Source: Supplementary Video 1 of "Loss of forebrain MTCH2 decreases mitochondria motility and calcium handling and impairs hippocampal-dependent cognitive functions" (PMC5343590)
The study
The authors delete MTCH2, a mitochondrial outer membrane protein, in excitatory forebrain neurons of mice (MTCH2 F/F CamKIIα-Cre+) and compare them with MTCH2 F/F littermate controls in metabolism, behaviour, synaptic physiology and mitochondrial behaviour.

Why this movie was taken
It appears to belong to the mitochondrial motility assay. Primary hippocampal neurons from 1–2-day-old mice were co-transfected with MitoDsRed (labels mitochondria; presumably the orange signal) and CamKIIα-GFP (not evident in the frames shown). They were kept at 37 °C in 5% CO2 and filmed on a spinning-disc confocal with a 60× objective. It is a single panel; the labelled line is probably an axon, as axon sections 50–200 µm long and at least 50 µm from the soma were analysed. The methods give one image every 10 s for 3–5 min, but the file has 46 frames, so its exact timing is unsure. No clock or scale bar is visible. The caption does not give the genotype; it could be control or MTCH2-deleted.

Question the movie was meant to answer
Do mitochondria along this neuronal process change position over time, and if so which ones, in what direction and how far?

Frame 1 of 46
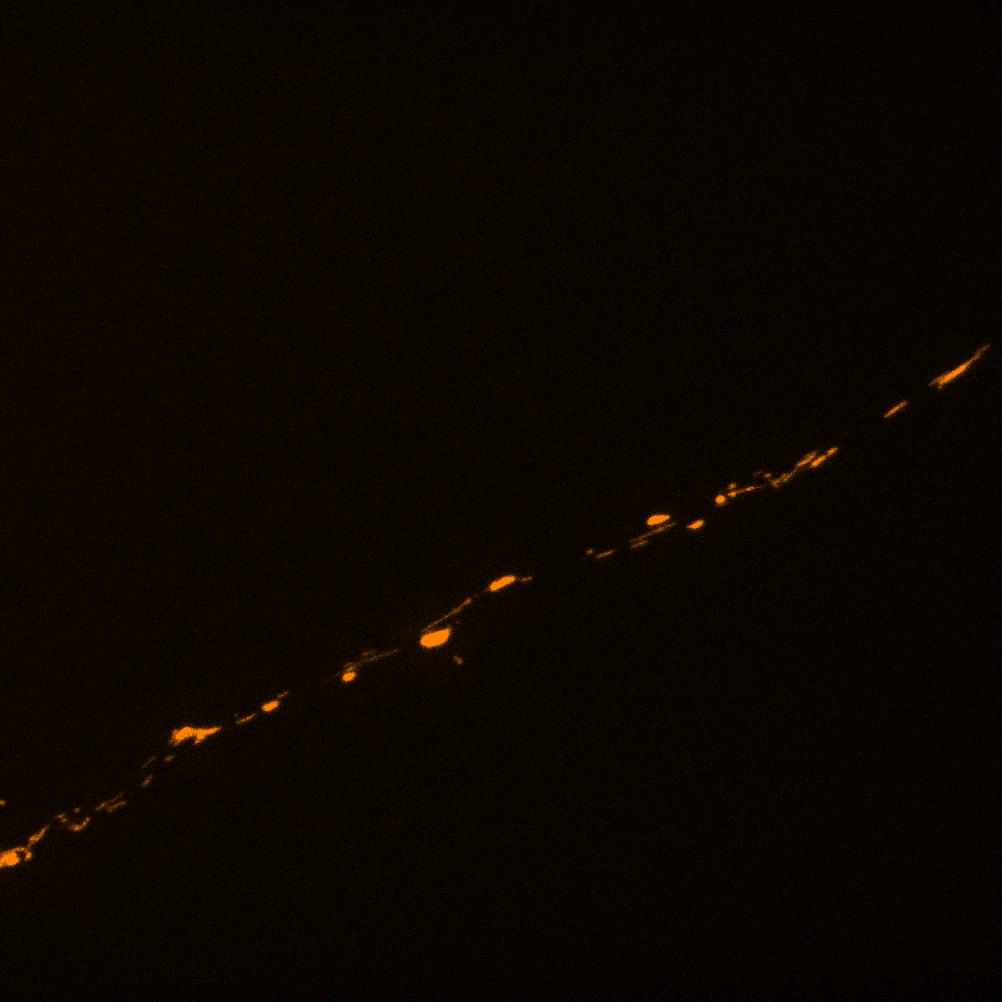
This neuron distributes mitochondria along a long, thin process, probably an axon, to supply ATP and buffer calcium far from the cell body. MitoDsRed marks only the mitochondria, so their arrangement traces the otherwise invisible process. In other neurons, kinesin-1 carries mitochondria outward along microtubules through the Miro and TRAK adaptors on the outer membrane, dynein returns them toward the soma, and anchors such as syntaphilin hold many in place, often near presynaptic sites. MTCH2 sits in that same outer membrane, so the experiment asks whether losing it alters this traffic; this neuron's genotype is not given.

At the start, the mitochondria form a discontinuous file, with clusters separated by stretches that have no detectable mitochondria. They differ in form: thin rods aligned with the process, small round ones, and several large, bright, rounded or irregular bodies. These bodies could be swollen mitochondria or tight groups, perhaps parked at varicosities, which the label alone cannot separate. In places slender mitochondria lie side by side or beside a large body, so they share a narrow stretch and moving ones would have to pass parked ones. One frame cannot tell moving from anchored mitochondria, and with the soma out of view, outward and inward directions remain undefined.

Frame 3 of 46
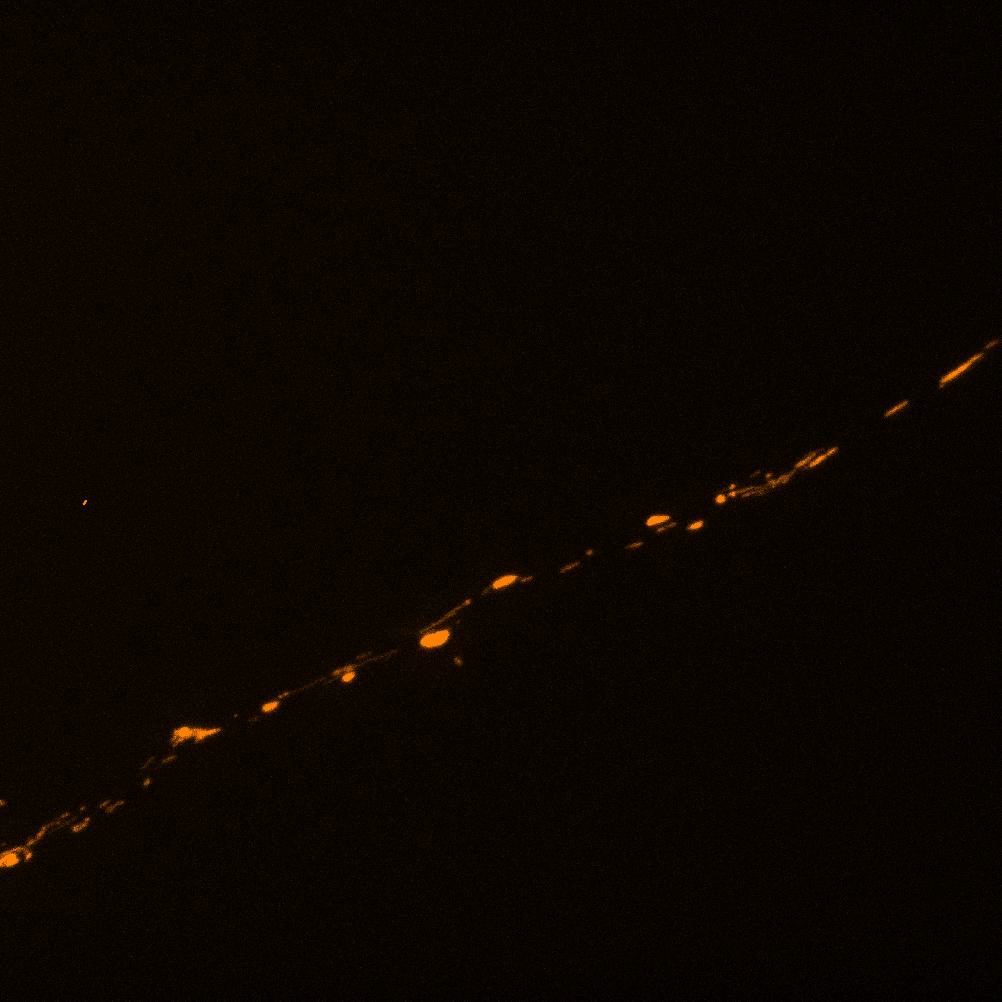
The neuron is transporting a minority of its mitochondria while most stay parked, so the file contains both moving and stationary ones. One traveller is a short rod in the sparse stretch between two large bodies. It moves toward the middle of the process, about its own length in the first frame and less in the second, passing a small round mitochondrion that stays put. One-way movement beside a fixed neighbour points to motor-driven transport along microtubules rather than diffusion or drift of the whole axon, and the shortening step suggests this run is losing pace.

Other slender mitochondria run the opposite way, and faster. A brighter rod leaves the gap beside the irregular body, slides past the outer of two small round mitochondria and reaches about the inner one, covering roughly two of its own lengths per frame. A thread beside the body bordering the far cluster seems to slip past it and join that cluster. Overlap makes identities less than certain, but traffic is bidirectional, as expected if kinesin and dynein are both working. The large bodies hold position, consistent with anchoring or a lack of active motors.

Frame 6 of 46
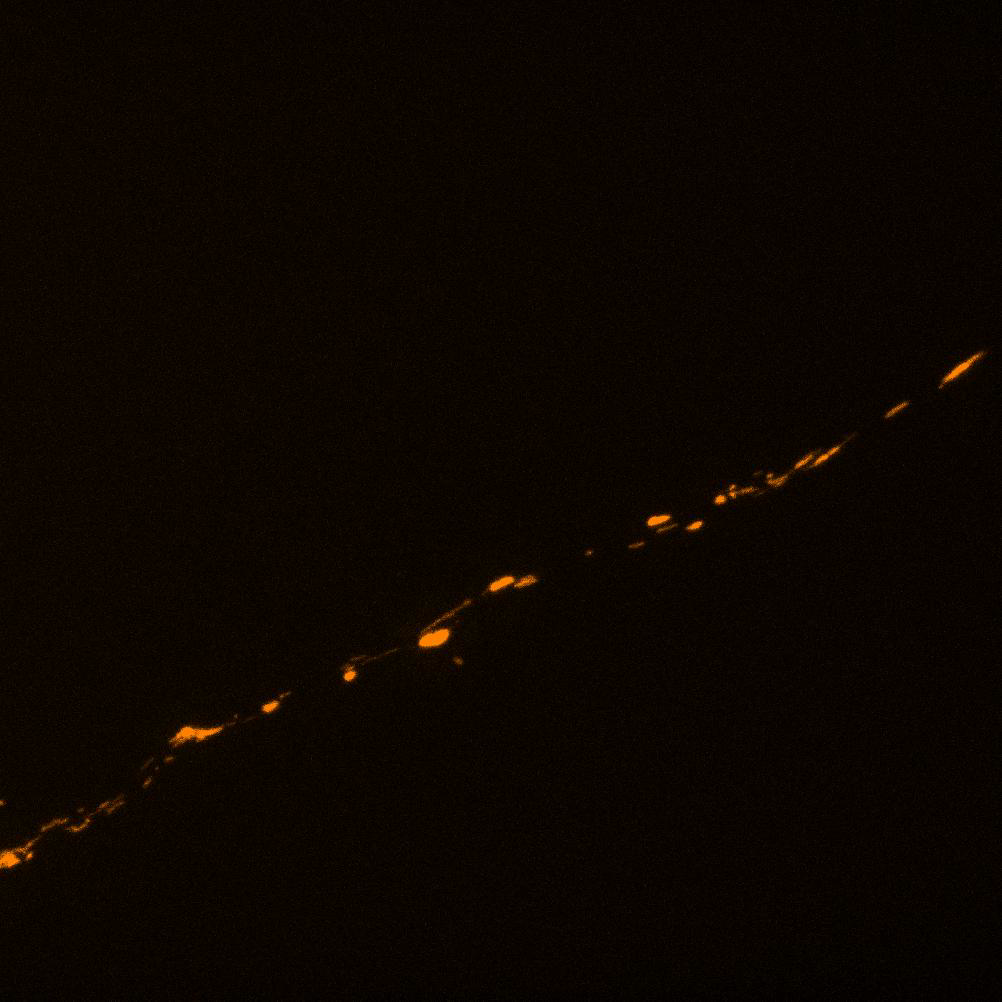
The neuron drives one bright, slender mitochondrion on a sustained run past several parked ones while the short rod coming the other way slows. The bright rod leaves the inner small round mitochondrion, crosses the gap beyond it, slides alongside the largest body and reaches the outer side of the central body, by near-equal steps of two to three of its own lengths. Such even steps in one direction suggest motors that stay engaged, with enough free track to pass parked organelles.

The short rod creeps by only a small part of its length per frame and is then hidden at the central body. The signal there becomes brighter than the short rod could make alone and matches the two travellers overlapping beside a small resident, so the contact does not show fusion. The slowdown could reflect brief tethering, motor detachment or opposing motors.

Near the far end, a faint mitochondrion probably travels inward past a parked rod toward the cluster. All the large bodies hold position, so the axon itself is not drifting and the parked pool remains anchored.

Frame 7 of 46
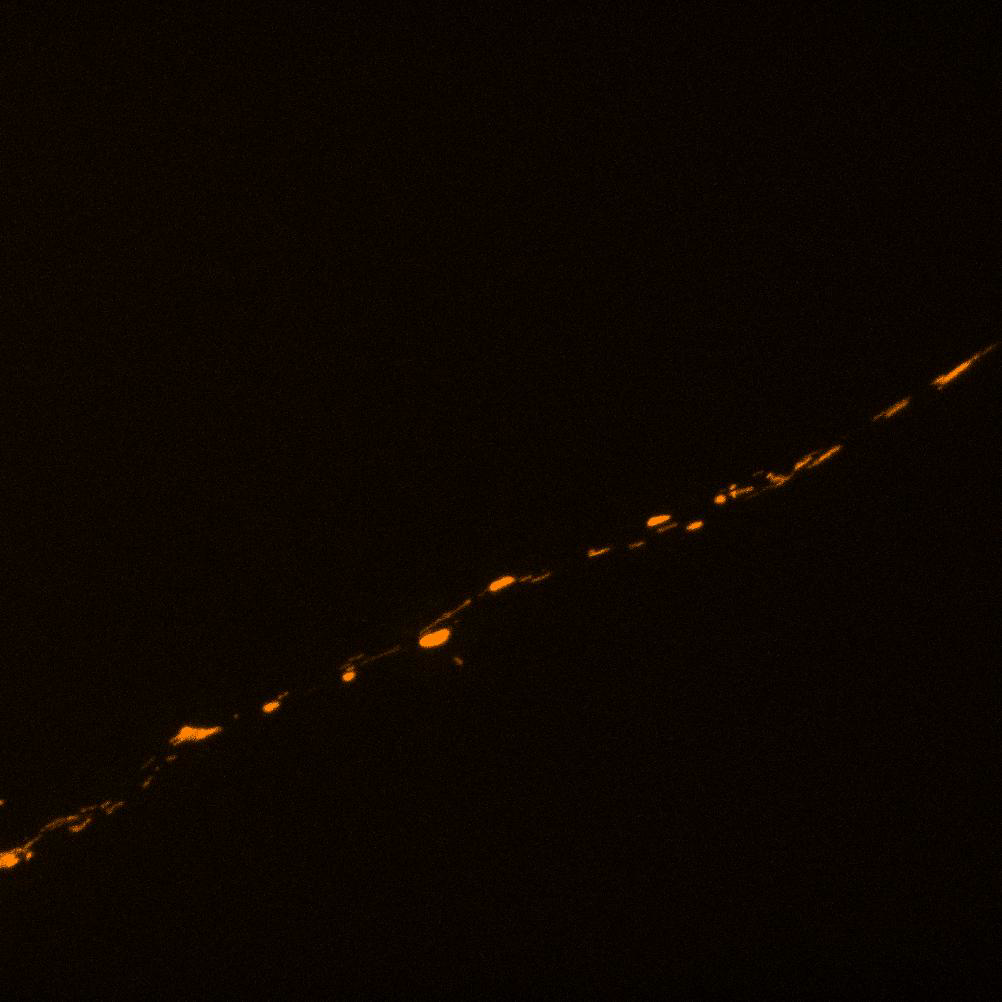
The neuron separates two mitochondria that met beside the central body, sending each on its own way. The bright one continues its run across the sparse stretch and now lies against the small round mitochondrion that was alone there. Its heading, step and brightness match its earlier movement. The dimmer short rod stays behind with the small resident, as two thin pieces, and has hardly moved from where it went out of sight. Passing at one site in opposite directions, and coming apart within a frame, suggests contact without lasting fusion.

Near the far end, the faint mitochondrion trailing the cluster is no longer there and a thread along the cluster's lower side is clearer, so it probably moved in among the parked ones. The long end rod shows a bulge toward the cluster and a thin extension on its outer side, probably another mitochondrion arriving. Inward here means toward the middle of the filmed process, since the soma's direction is unknown. The large bodies remain anchored.

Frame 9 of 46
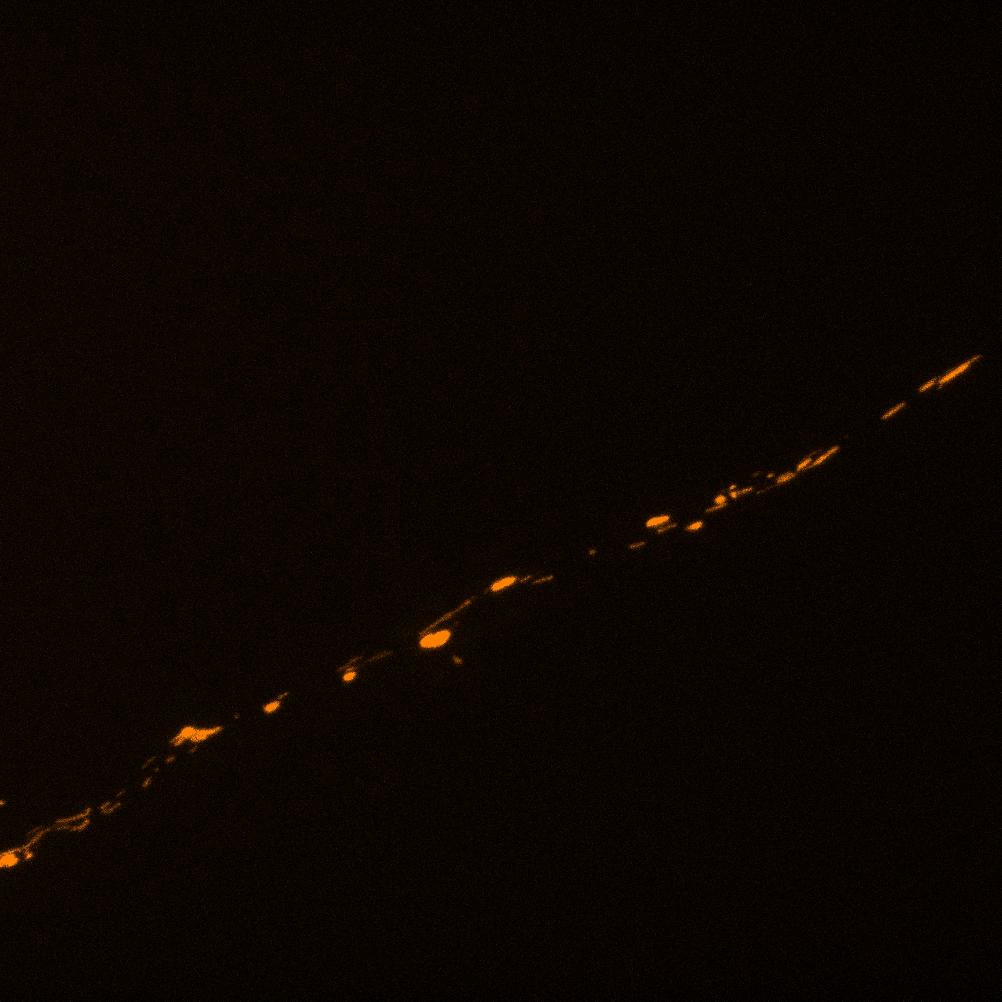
The neuron keeps the bright, slender mitochondrion running through several parked sites without stopping to join them. The rod leaves the small round mitochondrion in the sparse stretch, which stays behind alone. The thread beneath the next large body then brightens and lengthens, probably as the rod overlaps it. One frame later that thread dims again and a rod appears at the near edge of the far cluster. The steps match those it made before the central body, so a single motor-driven run fits best, although overlap hides part of the route. The short rod heading the other way only shuffles back and forth beside the central body, so track conditions alone do not set the pace; each mitochondrion's own motors or tethers matter.

Near the far end, the thin extension outside the long rod disappears and a short rod emerges on its inner side. An arriving mitochondrion has probably slid past the long one, but a fragment splitting from the long rod would look similar. The large bodies remain parked, so docked mitochondria do not block traffic along this process.

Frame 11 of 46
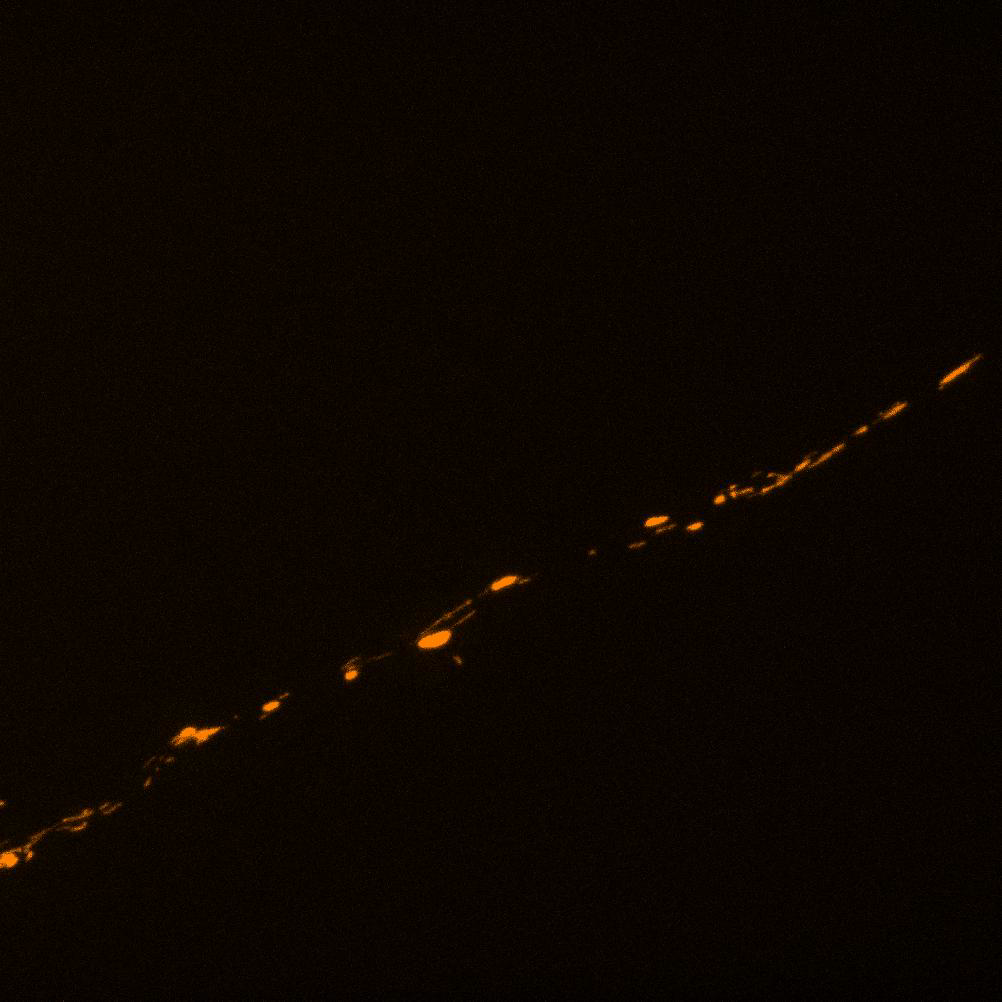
The neuron keeps traffic moving both ways, and a hesitating mitochondrion resumes its run. The short rod that had been shuffling on the outer side of the central body slides alongside it and then reappears beside the largest body, next to the parked thread there. It keeps the heading it had when first seen, so it paused and re-engaged its motors rather than turning back. In zebrafish sensory axons, mitochondria also mostly keep their direction after a pause (PMC6579510).

The bright runner enters the far cluster and then slows sharply among its parked members. Near the far end, the short rod overlaps the parked rod and then emerges on its inner side, close to the cluster. The long end rod keeps its length and the parked rod stays put, supporting passage of a separate mitochondrion.

Bypassing without displacing parked neighbours suggests motors on several microtubule tracks, though the tracks are unlabelled.

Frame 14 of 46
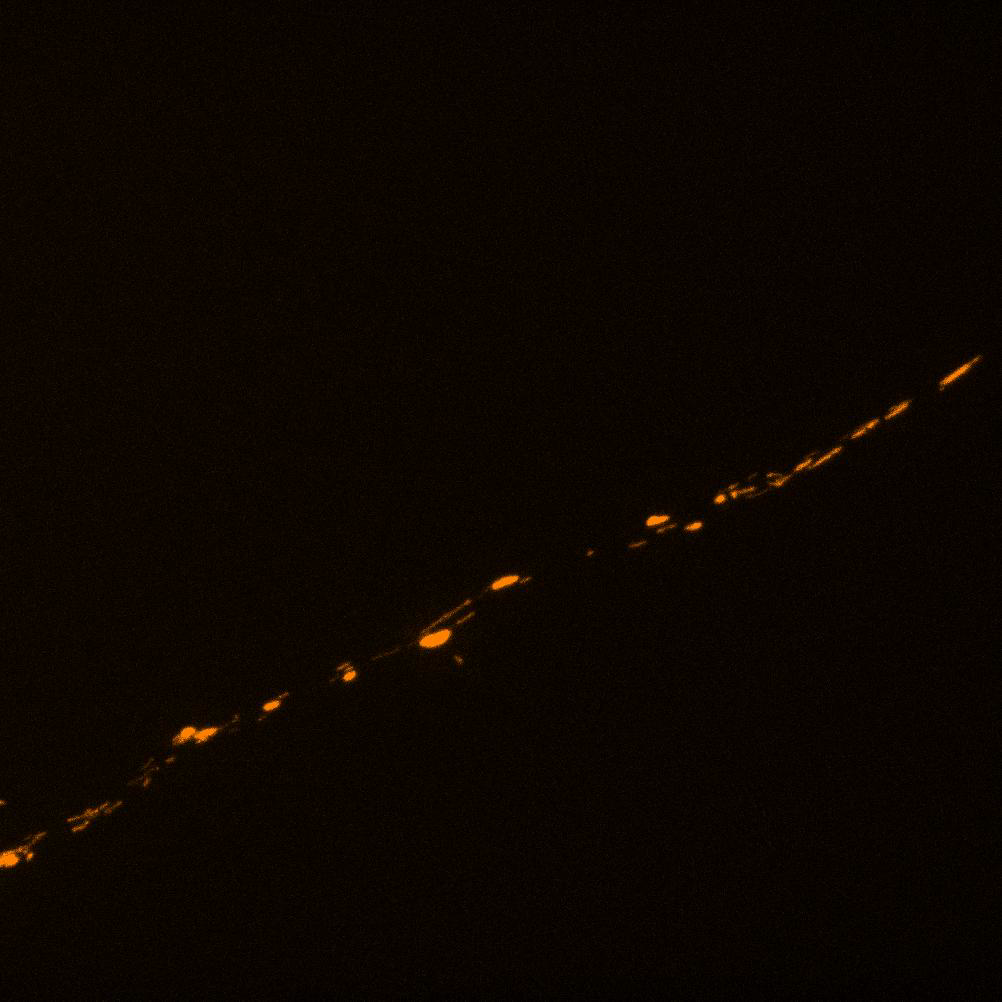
The neuron now holds one of its travellers in place while traffic continues elsewhere. The slender rod that reached the largest body stays beside it throughout, so its run has paused. Short-term docking, detached motors or balanced opposing motors would all look like this.

Near the far end, the short rod moves inward, with a thin thread linking it visually to the parked rod. It then lies slightly farther out as one of two close pieces, so it apparently stops short of the cluster. A brief extension on the long rod's inner side vanishes as the parked rod brightens. This is probably another inward arrival, though an outward passage would look similar.

At the opposite end, the irregular body's tapered edge becomes blunter and its two lobes stand out more, while faint signal just beyond it grows. A slender mitochondrion may have slid away, which would make this body a tight group rather than one swollen organelle, but the change in its outline is small.

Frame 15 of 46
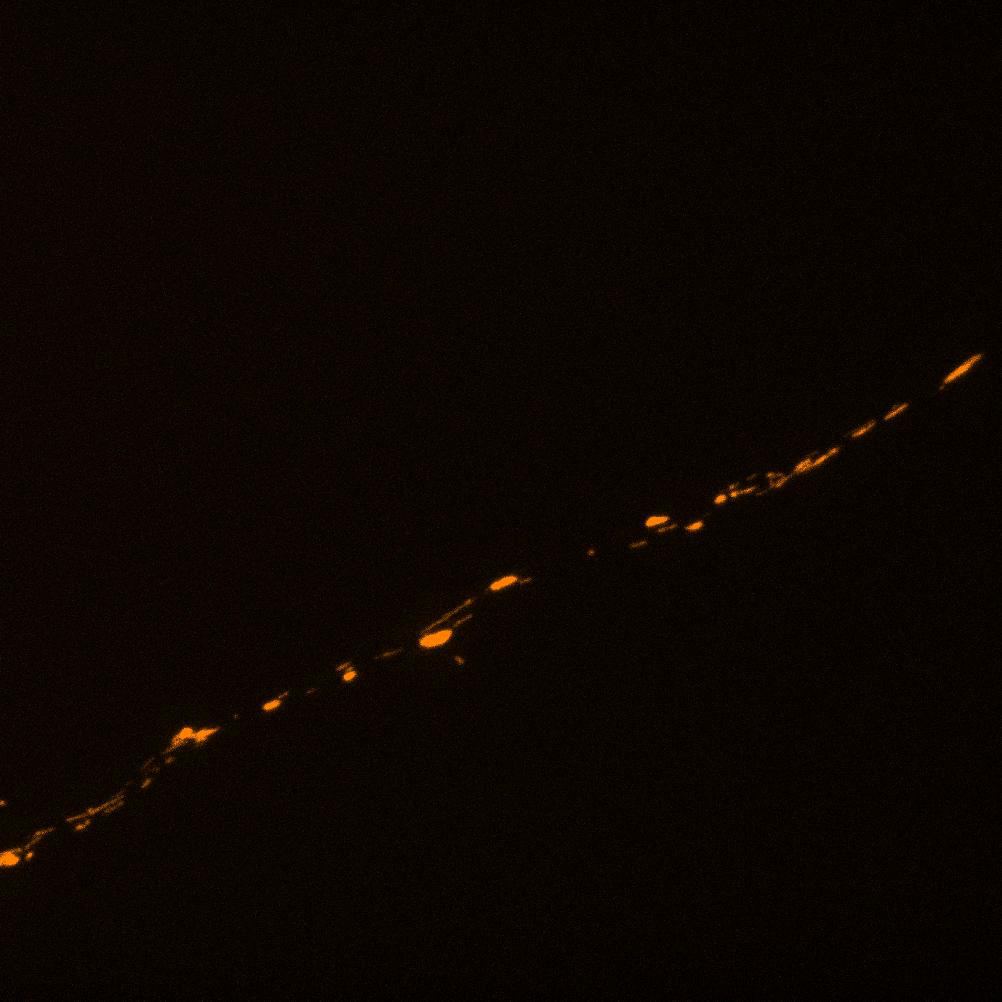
The neuron keeps shuffling slender mitochondria around parked ones, most visibly near the two ends. At the irregular body, the two lobes are again joined by signal and a tapered tail now points away from the middle of the process, while the faint streak on the body's central side shrinks to a spot. A slender mitochondrion probably slid along the body from that side, which supports a tight, changing group over one swollen organelle; a local shape change would look similar. A faint short rod also appears in the gap between the two small round mitochondria farther in, so traffic continues there, though its direction is unclear.

Near the far end, the two close pieces become one compact rod, the parked rod thins, and the cluster's outer part fills in. One piece probably moved inward into the cluster, so my earlier reading that it stopped short may describe only a pause. The traveller beside the largest body remains docked, and the large bodies stay anchored.

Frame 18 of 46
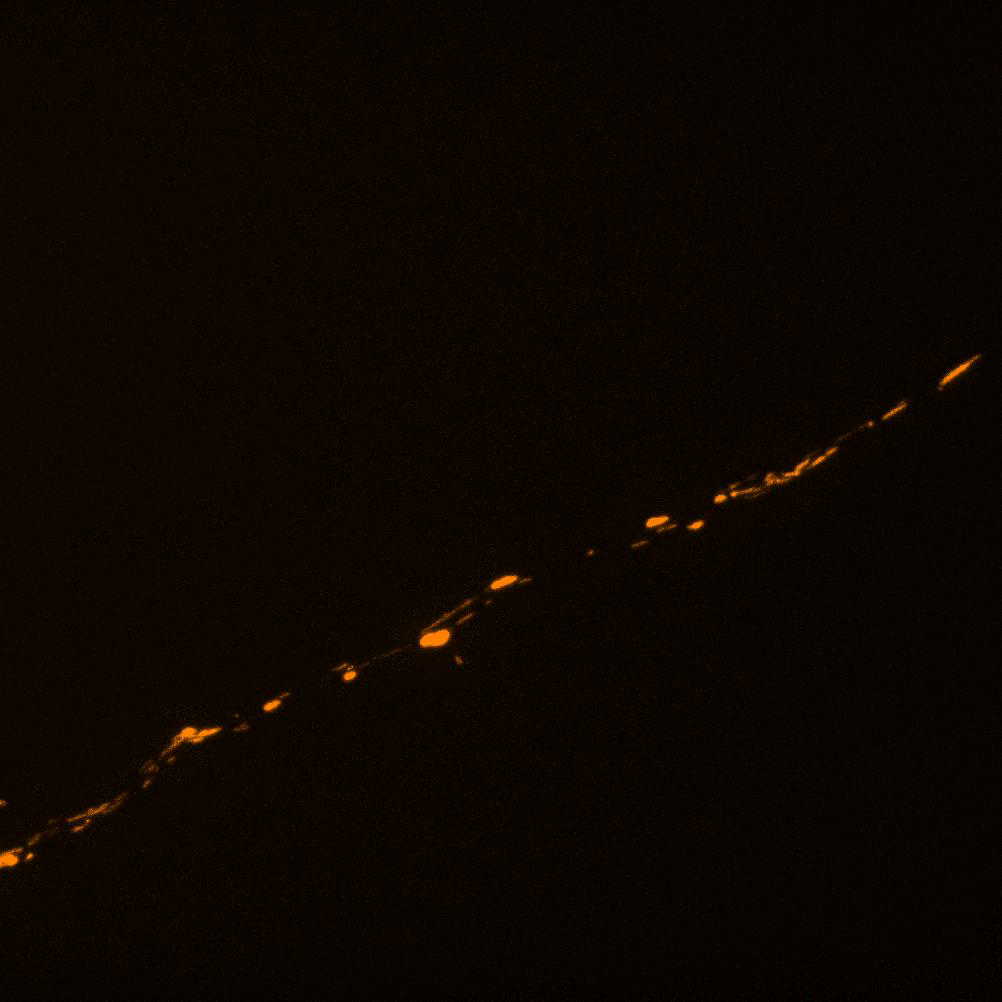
The neuron keeps moving and stretching slender mitochondria past anchored ones, with the clearest changes near the far cluster. The compact rod just outside that cluster dims, and by the end a long, faint thread tipped with a small bright spot spans its place. A mitochondrion is probably being drawn out as a motor pulls one end against a held one, although separate thin mitochondria in line would look similar. Inside the cluster, signal spreads inward from the outer part into a nearly continuous strand, consistent with the arrival I proposed entering and sliding on.

Toward the opposite end, the faint rod between the two small round mitochondria disappears, and a short rod appears beyond the outer one, close to the irregular body. It may have passed its parked neighbour, but faint signal shows first at the irregular body's edge, so release from that body is at least as likely and the direction stays open. The irregular body's tail, on its other side, lengthens away from the middle, supporting movement along a changing group. The docked traveller and large bodies stay put.

